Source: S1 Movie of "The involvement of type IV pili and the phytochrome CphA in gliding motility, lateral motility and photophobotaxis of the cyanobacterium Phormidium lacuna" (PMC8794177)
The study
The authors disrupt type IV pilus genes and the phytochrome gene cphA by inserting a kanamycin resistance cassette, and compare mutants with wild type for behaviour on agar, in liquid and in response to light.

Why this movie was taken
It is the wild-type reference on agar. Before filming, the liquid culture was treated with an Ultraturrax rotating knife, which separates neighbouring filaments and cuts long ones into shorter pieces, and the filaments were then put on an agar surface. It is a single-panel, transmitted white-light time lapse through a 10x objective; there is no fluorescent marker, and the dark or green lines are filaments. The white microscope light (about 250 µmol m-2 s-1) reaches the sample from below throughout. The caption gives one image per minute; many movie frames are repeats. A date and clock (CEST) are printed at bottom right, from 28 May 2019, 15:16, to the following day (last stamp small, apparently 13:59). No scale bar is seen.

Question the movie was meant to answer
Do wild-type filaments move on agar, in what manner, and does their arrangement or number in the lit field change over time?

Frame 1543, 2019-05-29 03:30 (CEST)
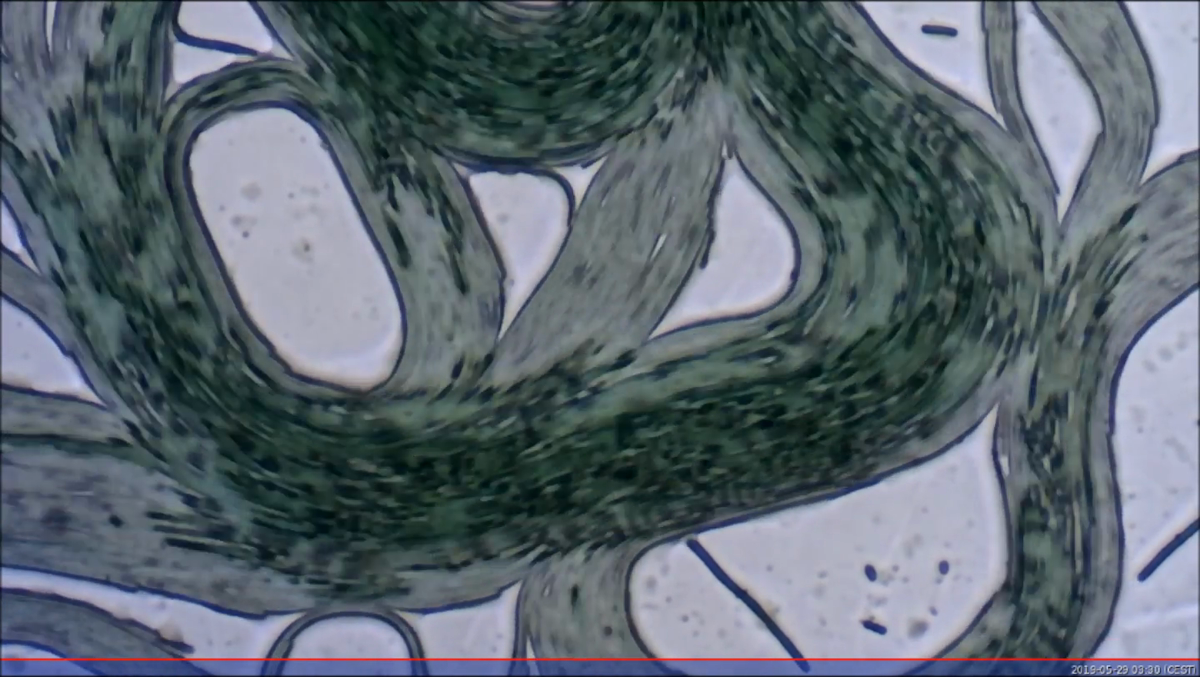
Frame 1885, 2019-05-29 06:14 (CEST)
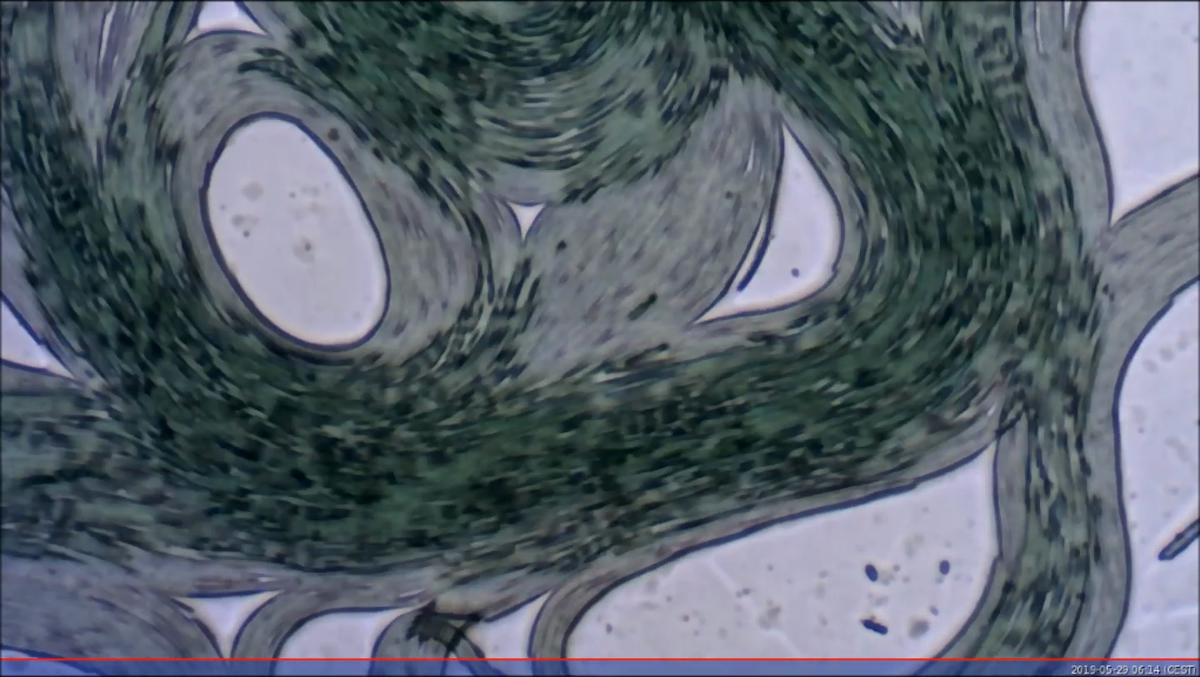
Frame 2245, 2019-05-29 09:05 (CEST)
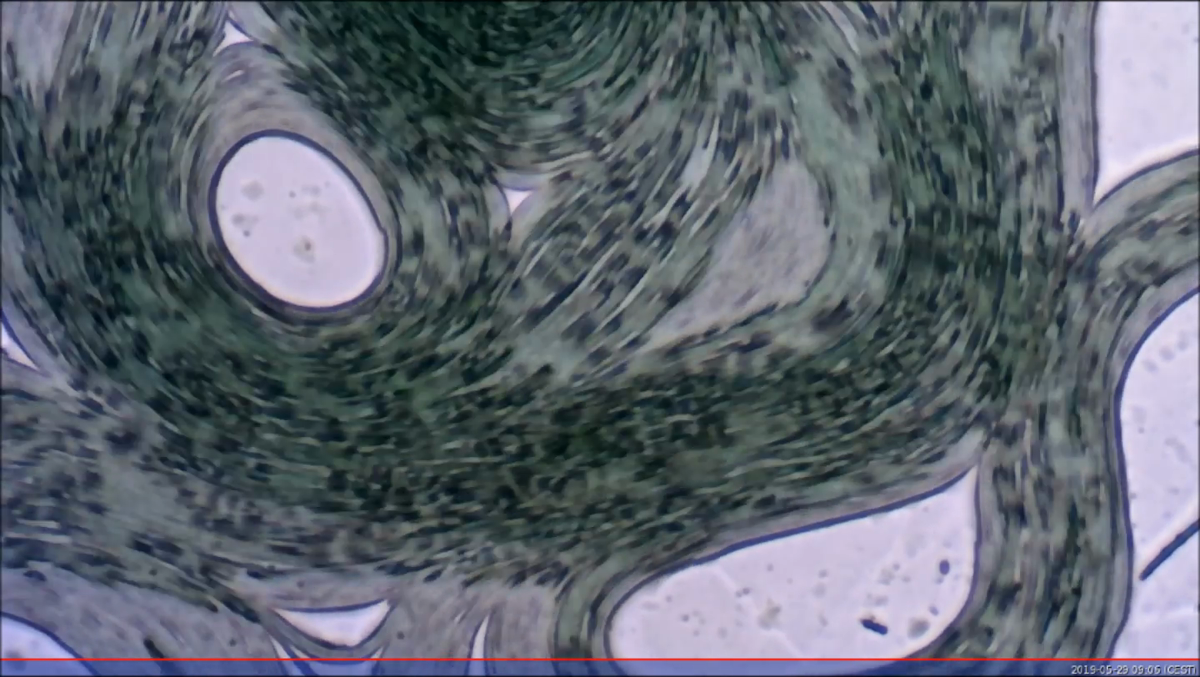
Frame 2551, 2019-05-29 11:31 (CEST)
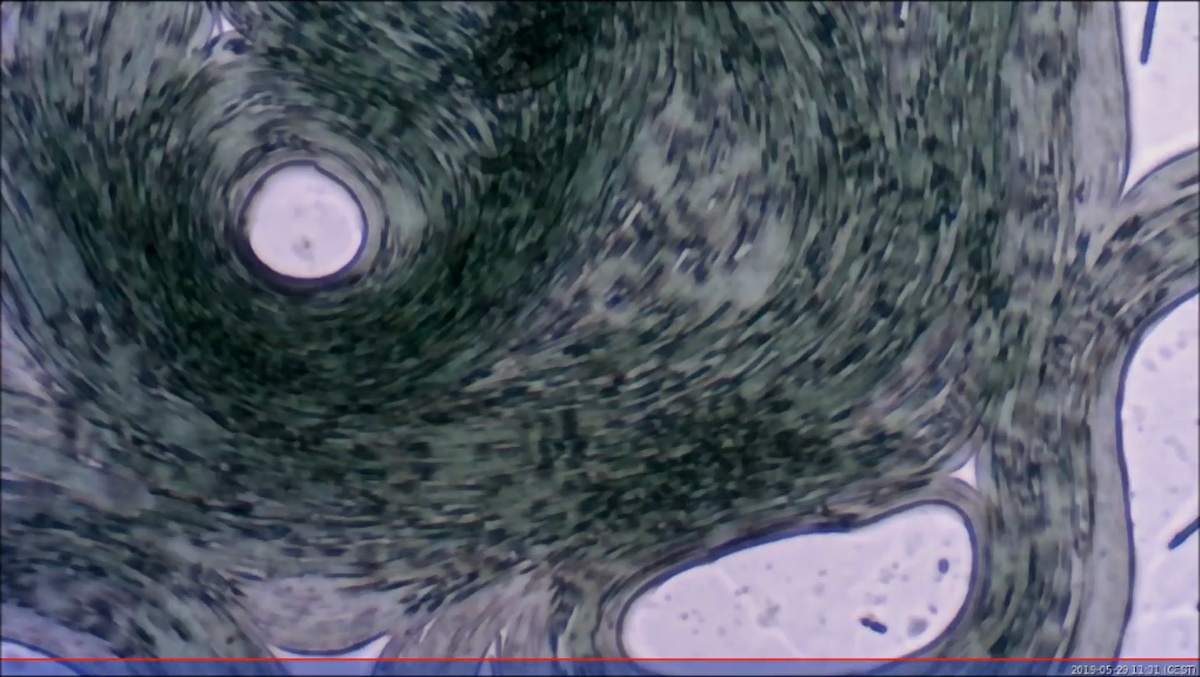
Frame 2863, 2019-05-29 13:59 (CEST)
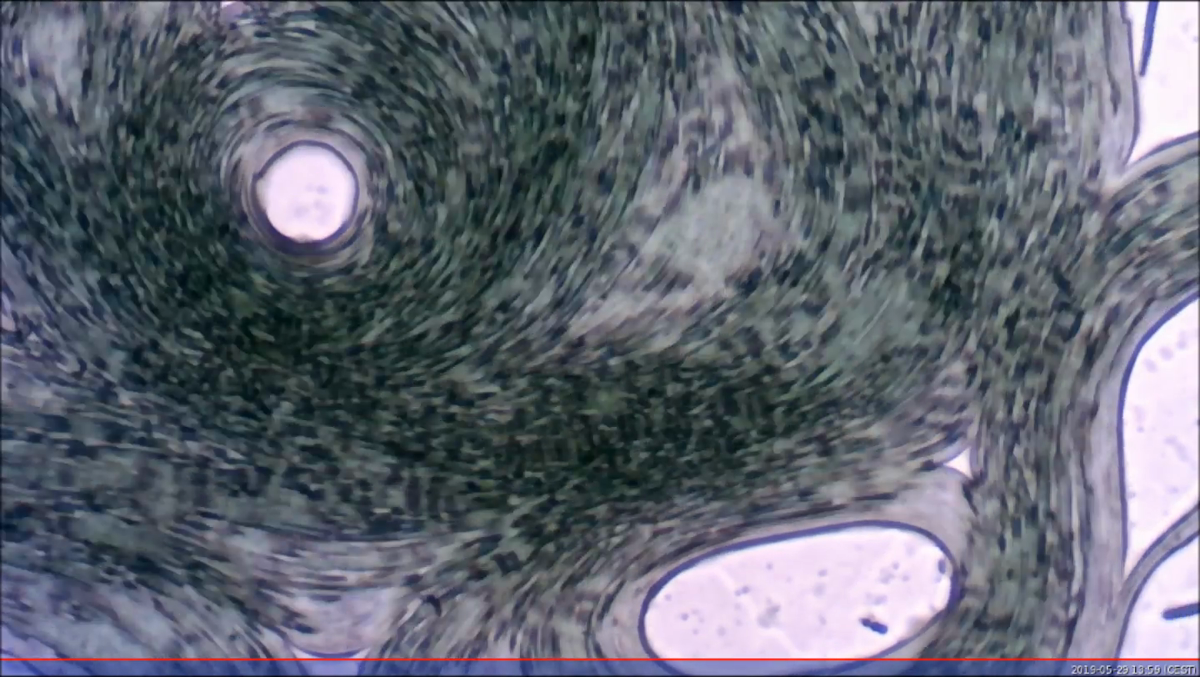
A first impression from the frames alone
The round opening migrates across the agar while it shrinks. Judged against the debris speck fixed on the agar inside it, the opening does not close evenly. From about 11:20 its lower rim advances over the agar while its upper rim retreats, re-exposing ground that the bridge and its recruits had covered. By the end the centre has moved by roughly a quarter of the opening's diameter (estimated by eye) and the speck lies at or under the lower rim. The notes describe shrinking and partial reopening, not translation. A thicker stacked band lies on the advancing side, so probably a layered stream pushes the ring or feeds it unequally, and the opening behaves as a mobile defect core.

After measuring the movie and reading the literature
A shrinking gap shifts after a bridge is absorbed
One bare patch in a sheet of gliding cyanobacterial filaments shifted by about 30% of its width, as its lower edge kept closing and its upper edge drew back over ground that had been bare about two hours earlier, before a band of filaments crossed it.

In wild-type Phormidium lacuna on agar, gliding filaments form a mat with bare openings bordered by filaments running along the rim. The first reader saw one such opening travel during the last two and a half hours. It does: registered on debris in another opening, its centre moved 30-35 px, 28-32% of its diameter, as the lower rim advanced and the upper rim withdrew. This is one opening in one movie.

What caused it is not directly tested, because filaments cannot be followed at one image per minute. Its history is informative. Near frame 2276 a bundle crossed the opening. The compartment above it had closed by 2521. The flattened lower compartment then rounded up, its upper rim withdrawing at about 100 px/h, then 23, then 9, into space it had occupied before: 94-100% of its later area lies inside the pre-bridge outline. The lower rim kept its earlier course, about 12 px/h before the bridge and 11 during it. Uneven closure below plus rebound above moves the centre. I hold this at about 65%.

Checks against it matter. Of three bridged openings where the slit behind the bridge closed, the rim rebounded in two, once by only about 8-14 px, and not in the triangle; lasting displacement followed in one of three. This same opening also widened once without a bridge, by about 15%. And after the rounding, from frame 2561, it moved 28.6 px in 2.1 h at nearly constant width, against at most 13.9 px in 22 overlapping no-bridge windows. That late translation is real and exceeds ordinary closure; slow further resorption of the bridge is my inference for it.

The reader's cause, a thick layered stream pushing the ring, has weak support. Darker sectors do advance faster here (rho -0.88), but that is one up-down contrast (rotation p=0.125), was not clear earlier with the same dark side, has the opposite sign in the triangle and lower-right opening, and lower-rim speed does not follow darkness in time. 'Mobile defect core' goes beyond one event whose upper rim reversed in the last 60 frames.

The other movies opened show filaments in liquid and cannot test this. The paper says bundles join, separate and form circles; none of its five figures follows an opening. Related work describes network coarsening, ring relaxation and collision-driven change. What remains new is the measured displacement and rebound of a single opening, so interest is low.

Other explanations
1. Thick layered stream pushes or feeds the ring unequally (reader's view; about 20%). For: inward rim speed is higher where the mat is darker (rho -0.88 over 24 rays, 2560-2820; -0.85, 2560-2840), and the late translation is unusual for this opening. Against: one up-down contrast, rotation p=0.125; same side dark at 1820-2240 (rho -0.26, p=0.25) and 1500-1800 (rho +0.24) without it; lower-rim speed does not follow darkness in time (rho -0.21 to -0.25, p 0.22-0.49, lag tests null); triangle opposite sign (+0.78) and lower-right +0.27 to +0.58. The predicted sign appears in 2 of 7 usable windows clearly or weakly (left opening, 2 of 3; triangle 0 of 1; lower-right 0 of 3).
2. Mobile ring or defect core with its own drift (about 14%). For: 2560-2800 both rims rise 24-31 px at nearly constant width; 28.6 px against 13.9 px control. Against: starts after a discrete event, slows, upper rim reverses in the last 60 frames, almost no new ground. Whether it would have continued is unknown: the movie ends.
3. Drift, focus or moving debris (under 1%). Debris fixed within about 2.5 px against 30-35 px.

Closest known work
Nearest opened: PMC8794177 itself: same movie, flexible bundles that join, separate and form circles. Left as new: the measured displacement and rebound of one opening.
PMC11578882 (opened in passages): Oscillatoria lutea reticulate networks coarsen slightly over hours to a stable length scale; dynamics 'not dominated by topological defects'. Same network reorganisation; no single opening followed.
PMC4284469 (opened in passages): Phormidium sp. KS rings, robust by changing the local radius of curvature. Same ring relaxation idea; no travelling opening.
PMC8365994 (opened in passages): Pseudanabaena rotating disks at 'a more stable location', reshaped by collisions; isolated dense disks, not holes in a mat.
PMC10581220 (opened in passages): Leptolyngbya disks that remain in position.
PMC4206854 (opened in passages): model of streams around low-density areas; no hole displacement in the passages read.
PMC4403855 (opened in passages): Bacillus loops migrate by pushing outward; different organism and mechanism.

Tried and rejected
First segmentation crashed. Triangle at 1740-1940 gave zero speeds everywhere and its second strand trace (1851-1991) is jumpy with the start point possibly outside the opening: neither is used. Speck matching is unreliable after about frame 2720. The speed-darkness correlation was rejected as cause; speed also correlates with starting radius (rho 0.69-0.97), the same geometry. Two further bridges, a loop in the triangle (1661-1801) and a strand in the lower-right opening (2021-2096), vanished with both sides still open, so their ground was re-exposed by withdrawal; they do not test rebound after slit closure. Bridges were picked by eye, not by a full census. No micrometres: no scale bar in the movie.

